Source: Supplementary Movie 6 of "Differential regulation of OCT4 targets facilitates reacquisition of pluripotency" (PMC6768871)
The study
The authors let mouse induced pluripotent stem cells differentiate for set times by removing 2i/LIF, then re-seed them as single cells in serum/LIF, which supports pluripotency, with or without doxycycline. Doxycycline switches on Oct4, Sox2, Klf4 and c-Myc transgenes in these cells.

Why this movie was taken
It is one of a set covering different differentiation times. Here the cells were differentiated for 96 h and re-seeded without doxycycline, on a feeder layer of mouse embryonic fibroblasts. Red is constitutive nuclear RFP in the tracked cells. Green in the live frames is GFP from one Nanog allele; in the last frame, labelled "96 hrs staining", green is described as Nanog staining after fixation. Red and green overlap appears yellow. The view is one field tiled from 5 × 5 images at ×20. Live images are listed at 0, 12, 24, 36, 48, 72 and 96 h, so frames are not evenly spaced; imaging began about 6 h after seeding. The file has 9 frames. No scale bar is seen.

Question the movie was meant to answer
How do the re-seeded cells grow and arrange themselves over 96 h, and does any Nanog signal appear in them?

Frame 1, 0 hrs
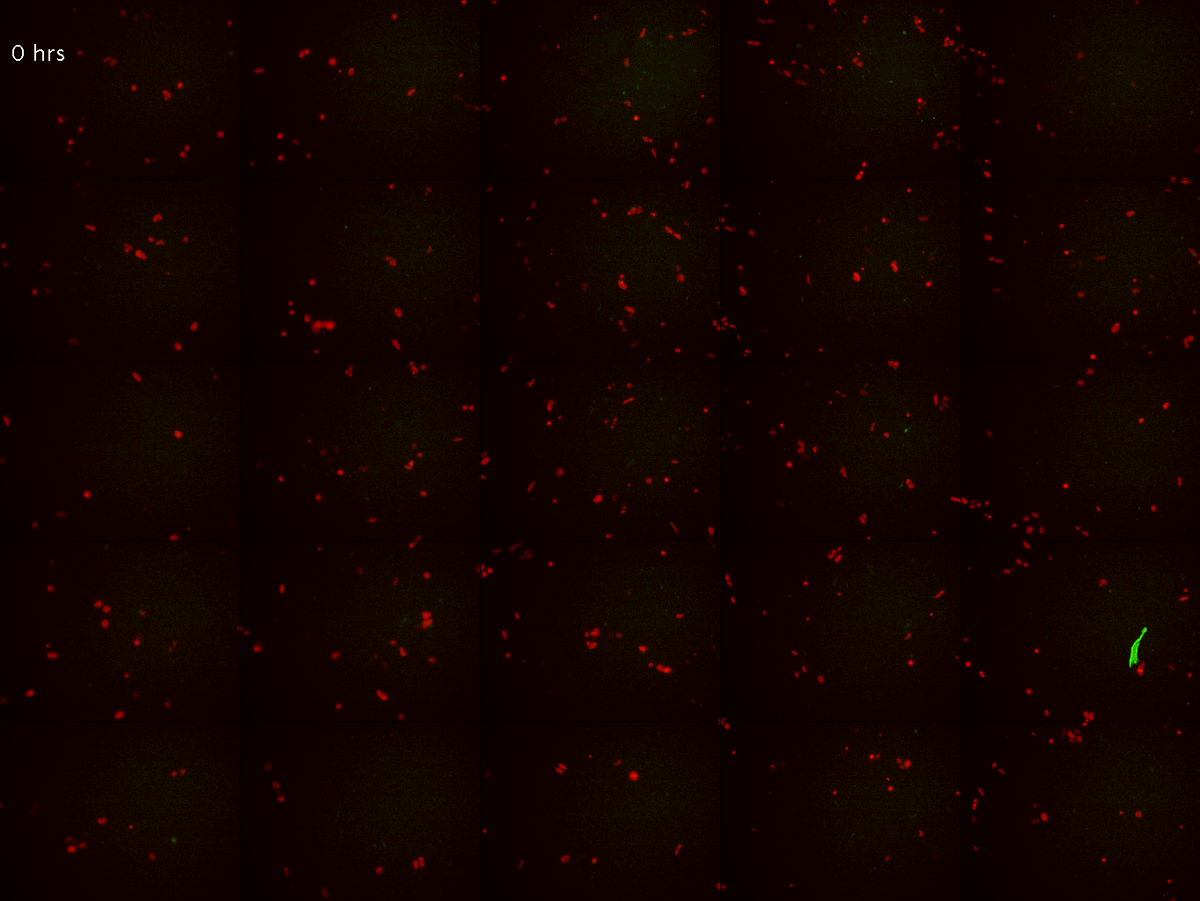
These are descendants of mouse iPS cells that have spent 96 h without 2i/LIF, dropped onto a layer of embryonic fibroblasts that carry no label and so stay invisible here. In naive pluripotent cells, Nanog works with Oct4 and Sox2 in a mutually supporting network, and LIF sustains it through Stat3. Removing 2i/LIF lets FGF/ERK signalling dismantle that network, and in other mouse cultures most cells have left the naive state well before 96 h. The experiment asks whether LIF, serum and feeders alone can bring Nanog back, since without doxycycline the Oct4, Sox2, Klf4 and c-Myc transgenes stay off.

About 6 h after seeding, the cells are sparse and mostly single, with some pairs, small groups and short files of RFP nuclei. Some nuclei are compact and round, others elongated, which probably reflects cells at different stages of attaching and spreading, though a few round ones could be dividing or dying. The short files may be cells lined up along fibroblasts. I see no convincing Nanog-GFP in RFP nuclei, so the reporter allele appears silent or below detection; the scattered specks and one intense streak lack nuclear shape and are probably autofluorescent debris. No compact, dome-like colonies exist yet.

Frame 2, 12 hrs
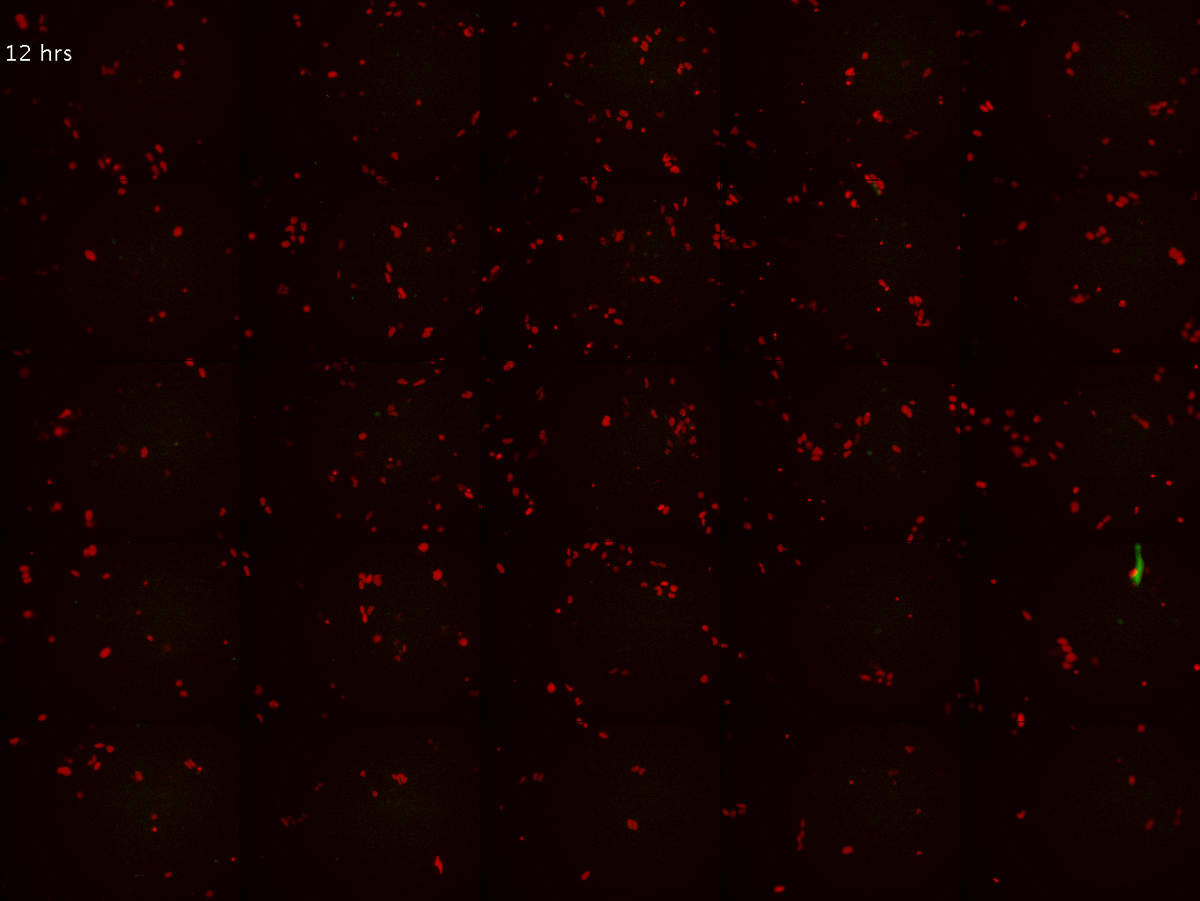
The cells have settled, spread and begun to multiply. Detected RFP nuclei are up by about a quarter, and the larger, smoothly oval ones have risen much more, as expected once cells flatten onto the feeders. Pairs and loose groups of about four to ten nuclei are now common where singles prevailed. Division is the likely main source, since cultured mouse pluripotent cells and their early derivatives often divide within 12 h or so, but late settling or migration could also add to groups, and a 12 h gap hides individual lineages. Gaps remain between nuclei in most groups, so these cells are not packing into the tight, E-cadherin-rich colonies typical of naive cells. Small, intense round nuclei are still about as common as before; these may be cells yet to spread, or dying or mitotic cells.

Nanog-GFP has not convincingly returned. One tight cluster has a faint, elongated patch along its edge, but it does not fill the large RFP nuclei there and could be weak reporter signal or autofluorescence. The bright streak keeps its place once a re-framing of the whole field is allowed for, so it is probably attached material rather than a moving cell or loose debris.

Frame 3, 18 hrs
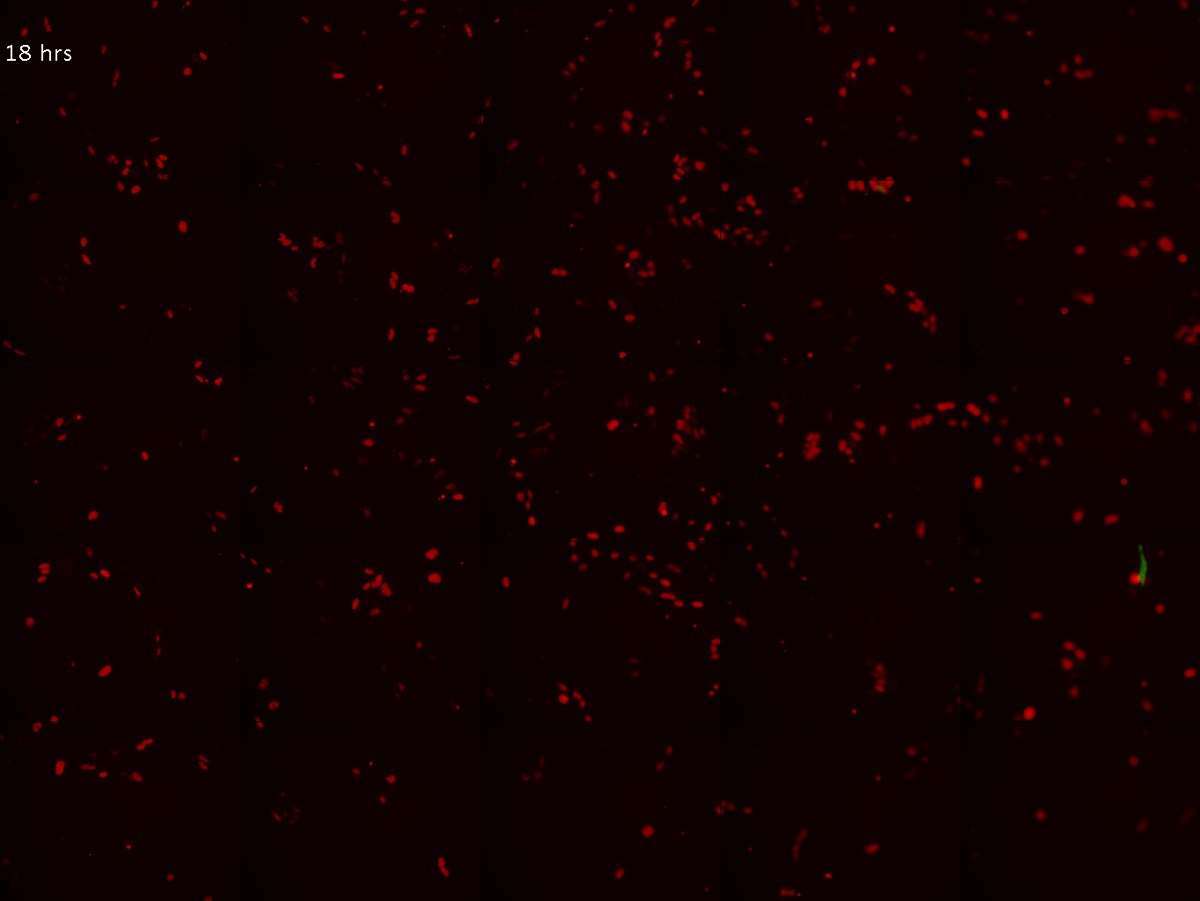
The cells are spreading and rearranging rather than multiplying over these six hours. Detected RFP bodies are about one-seventh fewer, and the loss is mainly among small, intense round ones, which are nearly halved; the larger nuclei hold steady in number. Those round cells have probably either flattened or died and detached. No rise in number is unsurprising if the interval is shorter than a typical division cycle. Some groups have opened into loose strings and arcs of smooth oval nuclei, while a few, including a knot of about six to eight, have drawn closer together. Cells are therefore motile yet partly cohesive, probably crawling over fibroblasts while making and breaking contacts. This mixed behaviour fits cells that have lost strong naive-type adhesion, although nuclei alone cannot show junctions.

Nanog-GFP remains absent from nearly all nuclei. The faint patch noted earlier has stayed with its cluster at much the same size and now overlaps smaller, dimmer RFP nuclei between large GFP-negative ones. A weak reporter signal deserves watching, but the irregular shape could still be autofluorescence or a dying cell. The bright streak is fading in place.

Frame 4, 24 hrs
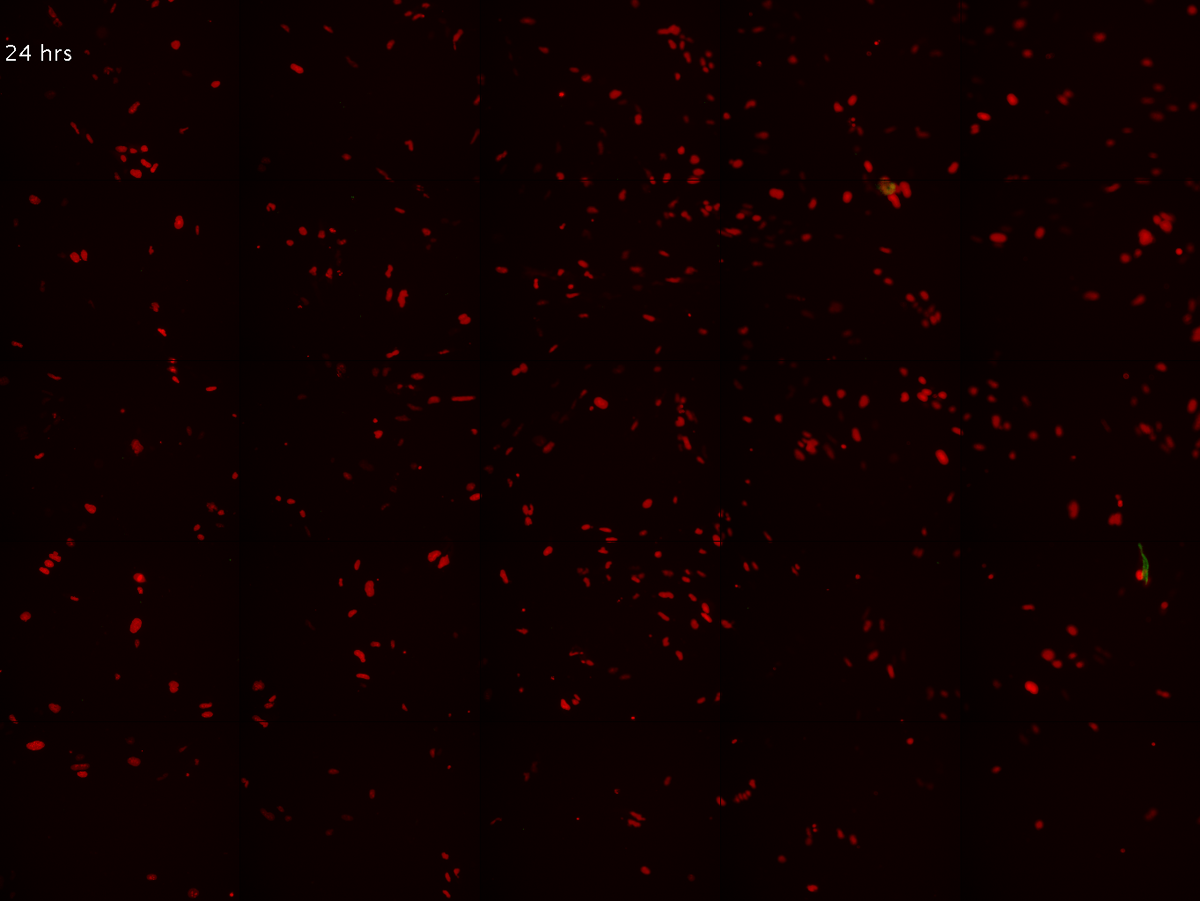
The RFP cells keep dispersing rather than building colonies. The arc of nuclei seen at 18 h has broken into well-separated ovals, and the diagonal file beside it has stretched out. The tight knot persists but has loosened at its edges. Cell contacts therefore seem short-lived, consistent with motile cells that have lost naive-type cohesion. Nuclei are only a few per cent more numerous, so any division is nearly balanced by loss or too slow to show in six hours, and daughters move apart rather than stay packed.

The main event is in the cluster watched since 12 h, whose Nanog-GFP patch has at least tripled in area in six hours, becoming brighter and rounded. Inside it, RFP shows a few small, dim, closely packed nuclei, while the large, brighter nuclei touching it remain GFP-negative. Intact packed nuclei favour a small group of cells using the Nanog allele over one dying, autofluorescent cell, although the mottled texture keeps the second possible. A tripling in six hours is too fast for division alone, so GFP is probably rising past detection in cells that were already there. Growth into a larger clump of packed GFP-positive nuclei would settle the matter. Elsewhere the reporter stays undetected.

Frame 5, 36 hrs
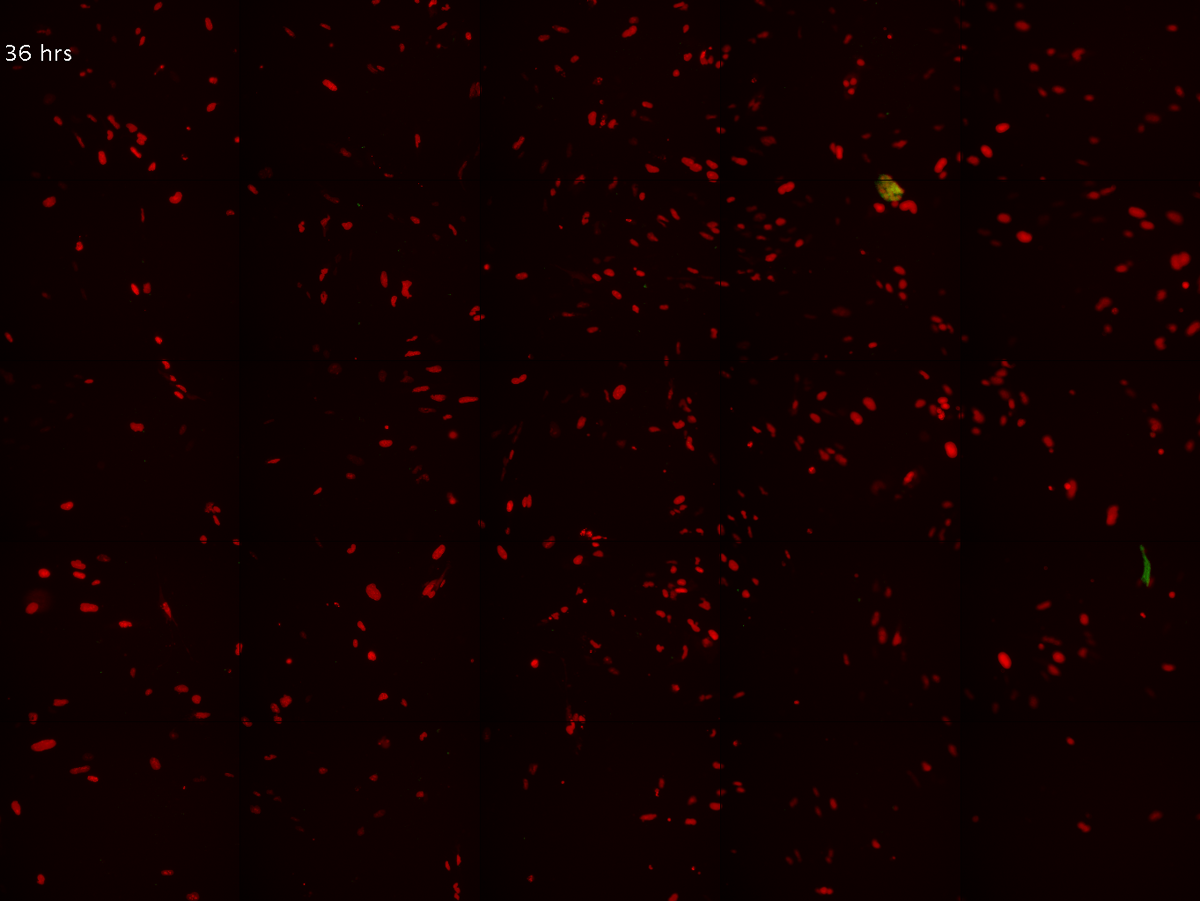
One small group of cells is now behaving like a pluripotent colony. The Nanog-GFP clump has grown roughly threefold in area in 12 h and has become a compact, sharply bounded oval, with GFP and RFP overlapping through most of it. RFP resolves roughly ten or more small, tightly packed nuclei inside, so this is a group of living cells; dying cells would more likely shrink or fragment. The faint patch at 12 h was probably this colony's early stage. A threefold gain is somewhat more than one division would give, and model fits to serum/LIF cultures put cell cycles at about 8.5–13.5 h (PMC5543144), so proliferation is probably combined with GFP rising past detection in cells already present. GFP is uneven, strongest on one side, so the cells do not all report Nanog equally.

The adjacent RFP nuclei are larger, smooth and GFP-negative, so shared medium and feeders are not enough to switch on Nanog. The founder may have reactivated the allele, or never fully left pluripotency and kept Nanog-GFP below detection; the frames cannot separate these. Elsewhere, cells stay scattered and motile, with loose groups reshuffling and little net increase. The bright streak persists in place without growing.

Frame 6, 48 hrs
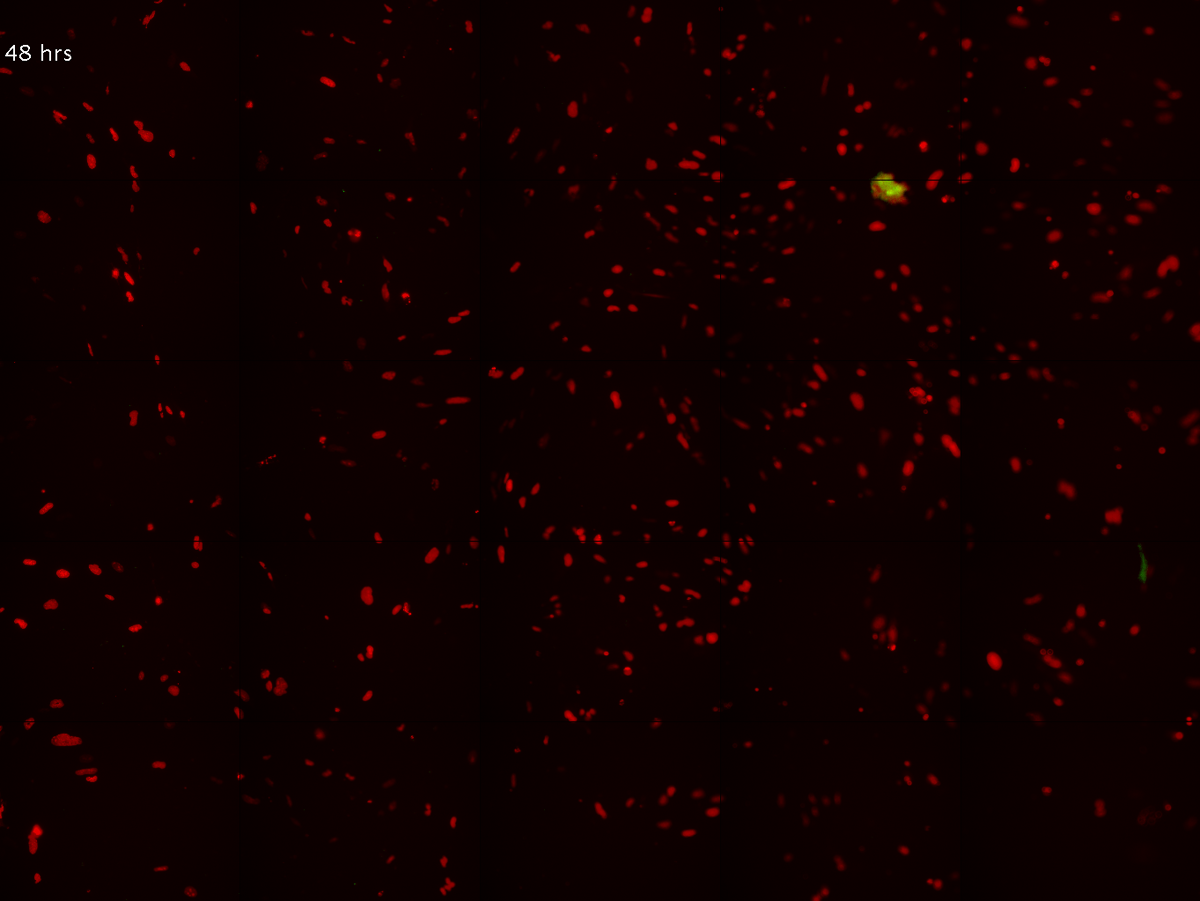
The Nanog-positive colony keeps growing as a cohesive unit, and its cells are becoming less alike. It covers perhaps a third to a half more area than at 36 h, less than a doubling. Some growth may be upward into a dome, which a flat view would miss. Nanog-GFP is now stronger through the core, so the allele is active there, although piled-up cells would also add signal. The outline has become lobed, with RFP-rich, GFP-poor patches along one edge. In other cultures, serum/LIF allows Nanog to fluctuate between cells, so these may be Nanog-low colony members, but they could also be differentiated neighbours pressed against it.

The large GFP-negative nuclei that touched the colony are no longer recognisable there; they have probably crawled away. Elsewhere cells remain scattered and Nanog-GFP-negative. Small, intense round bodies, some clustered like fragments, suggest that some cells are dying, which could offset division. The bright streak has faded and thinned, unlike a growing colony.

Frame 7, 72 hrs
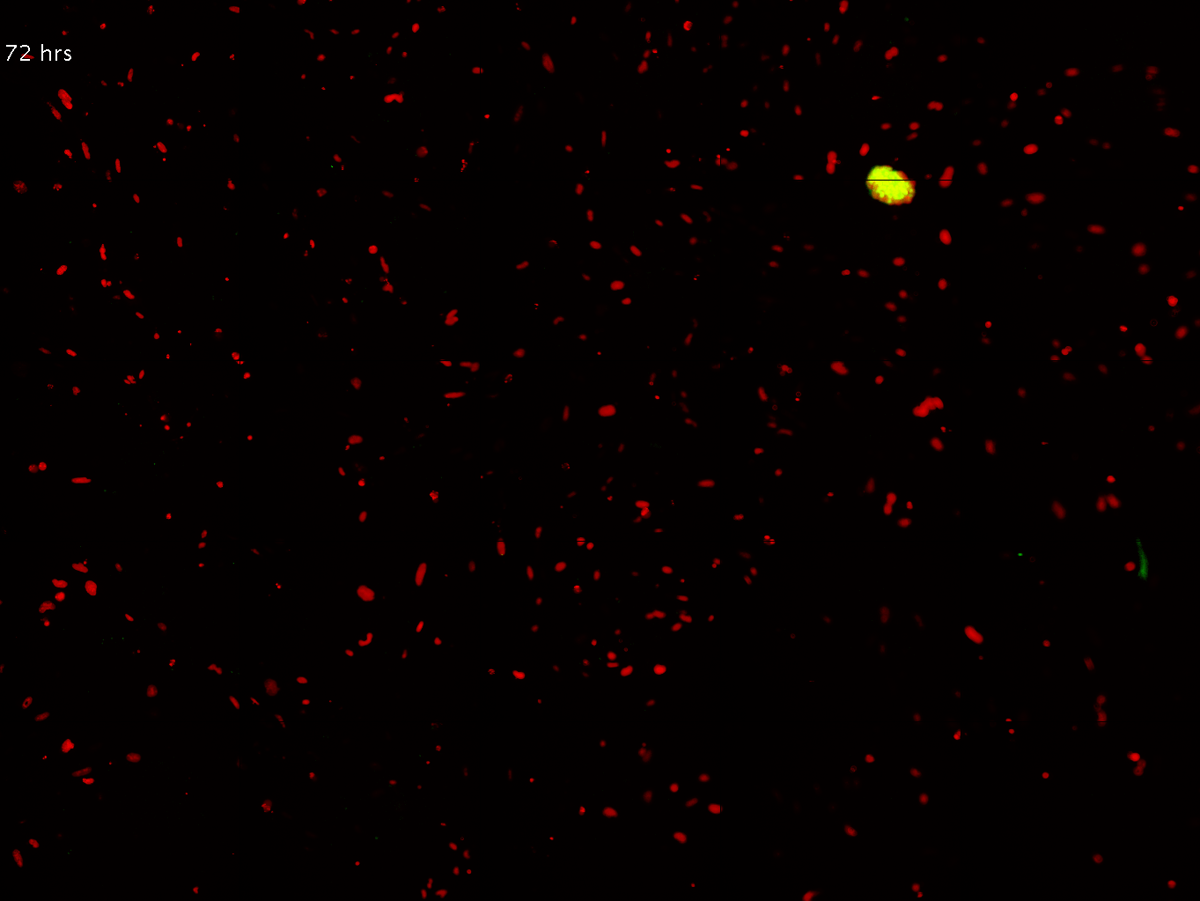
The Nanog-positive colony has consolidated into a compact, smooth oval, with its area up by about 80% in 24 h. That is still slow for cells that may divide about every 12 h, so upward growth into a dome, or some cell loss, probably hides part of the expansion. Piling up has support here: RFP per unit area of colony has risen by about half, while scattered RFP nuclei are not generally brighter. Small, tightly packed, rounded units show inside, as expected of cohesive naive-like cells. Nanog-GFP is much stronger and now saturates nearly half of the colony, whereas the old autofluorescent-looking streak has barely brightened, so a display change alone is unlikely. Stacked cells explain part of the gain; sustained Nanog transcription and accumulated stable GFP could explain the rest. An RFP-rich, GFP-poorer rim remains along one side, as at 48 h. It moves with the colony's contour, favouring Nanog-low members over passing neighbours.

Elsewhere detected RFP nuclei are nearly a fifth fewer, with touching pairs and small round bodies among them. Death probably now matches or exceeds division, though a darker display cutoff from this frame on, RFP silencing or focus could contribute.

No second Nanog-positive colony has appeared, so pluripotent growth stays confined to this one group.

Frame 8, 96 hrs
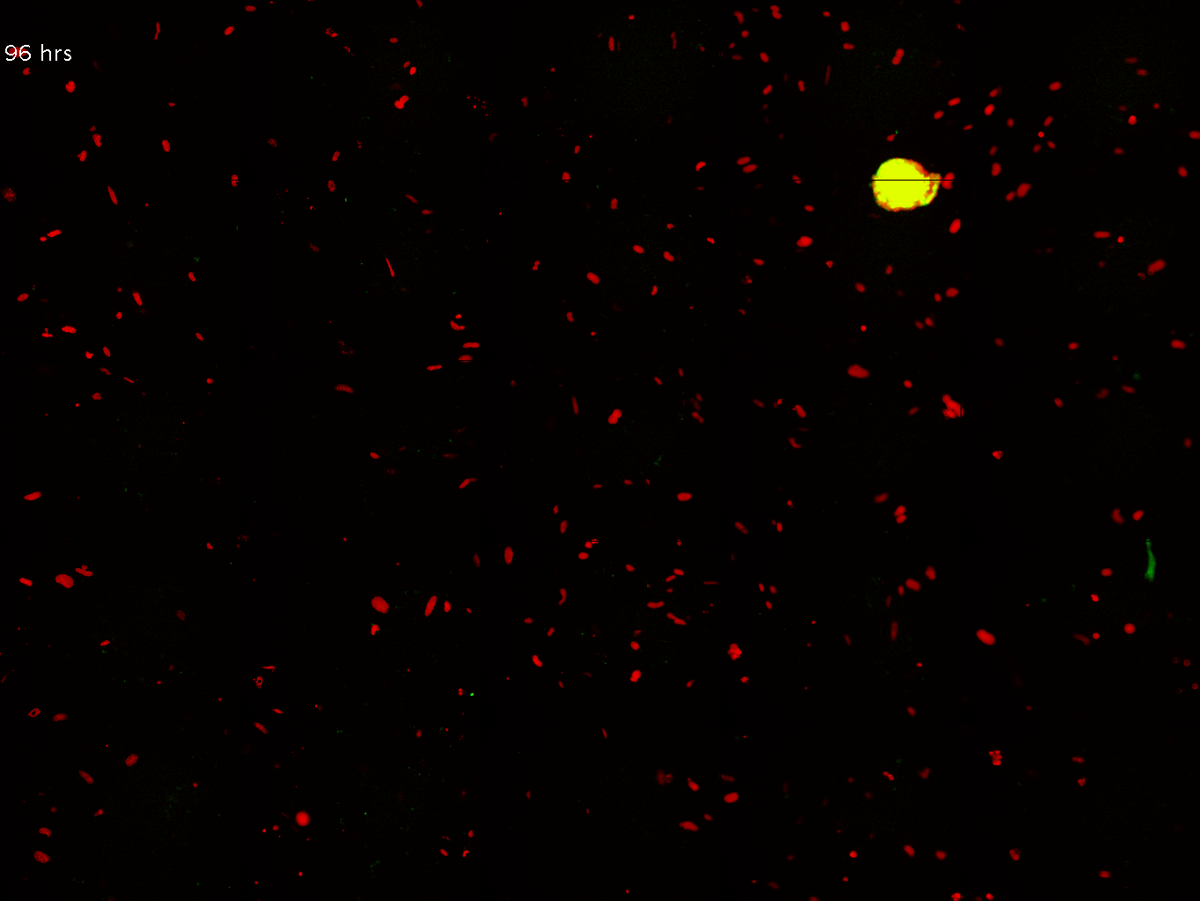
The Nanog-positive colony has kept expanding as one cohesive mass, covering roughly 90–95% more area than at 72 h. The pace is similar to the previous 24 h or slightly faster, so its cells are still dividing and holding together, probably with some upward piling too. Nanog-GFP now saturates the core and hides individual cells. The GFP background and the inert streak are also somewhat brighter, so the brightening cannot be read as a measured rise in Nanog, although the allele clearly remains active.

RFP-rich, GFP-poor cells line parts of the margin, about a tenth of the colony's area and mostly on the same side as before, where a mixed tongue reaches GFP-negative nuclei. This could be Nanog-low colony cells, local differentiation, or contact with neighbours as the colony spreads toward them; the thinner edge also gives less signal.

The scattered cells are about a quarter fewer than at 72 h. Their remaining nuclei are no dimmer, so cell loss outpacing division is the simplest reading, with RFP silencing or movement out of focus still possible. They show no convincing nuclear GFP, only specks and the old streak. Pluripotent growth thus still comes from one colony, while most descendants neither regain detectable Nanog nor expand.

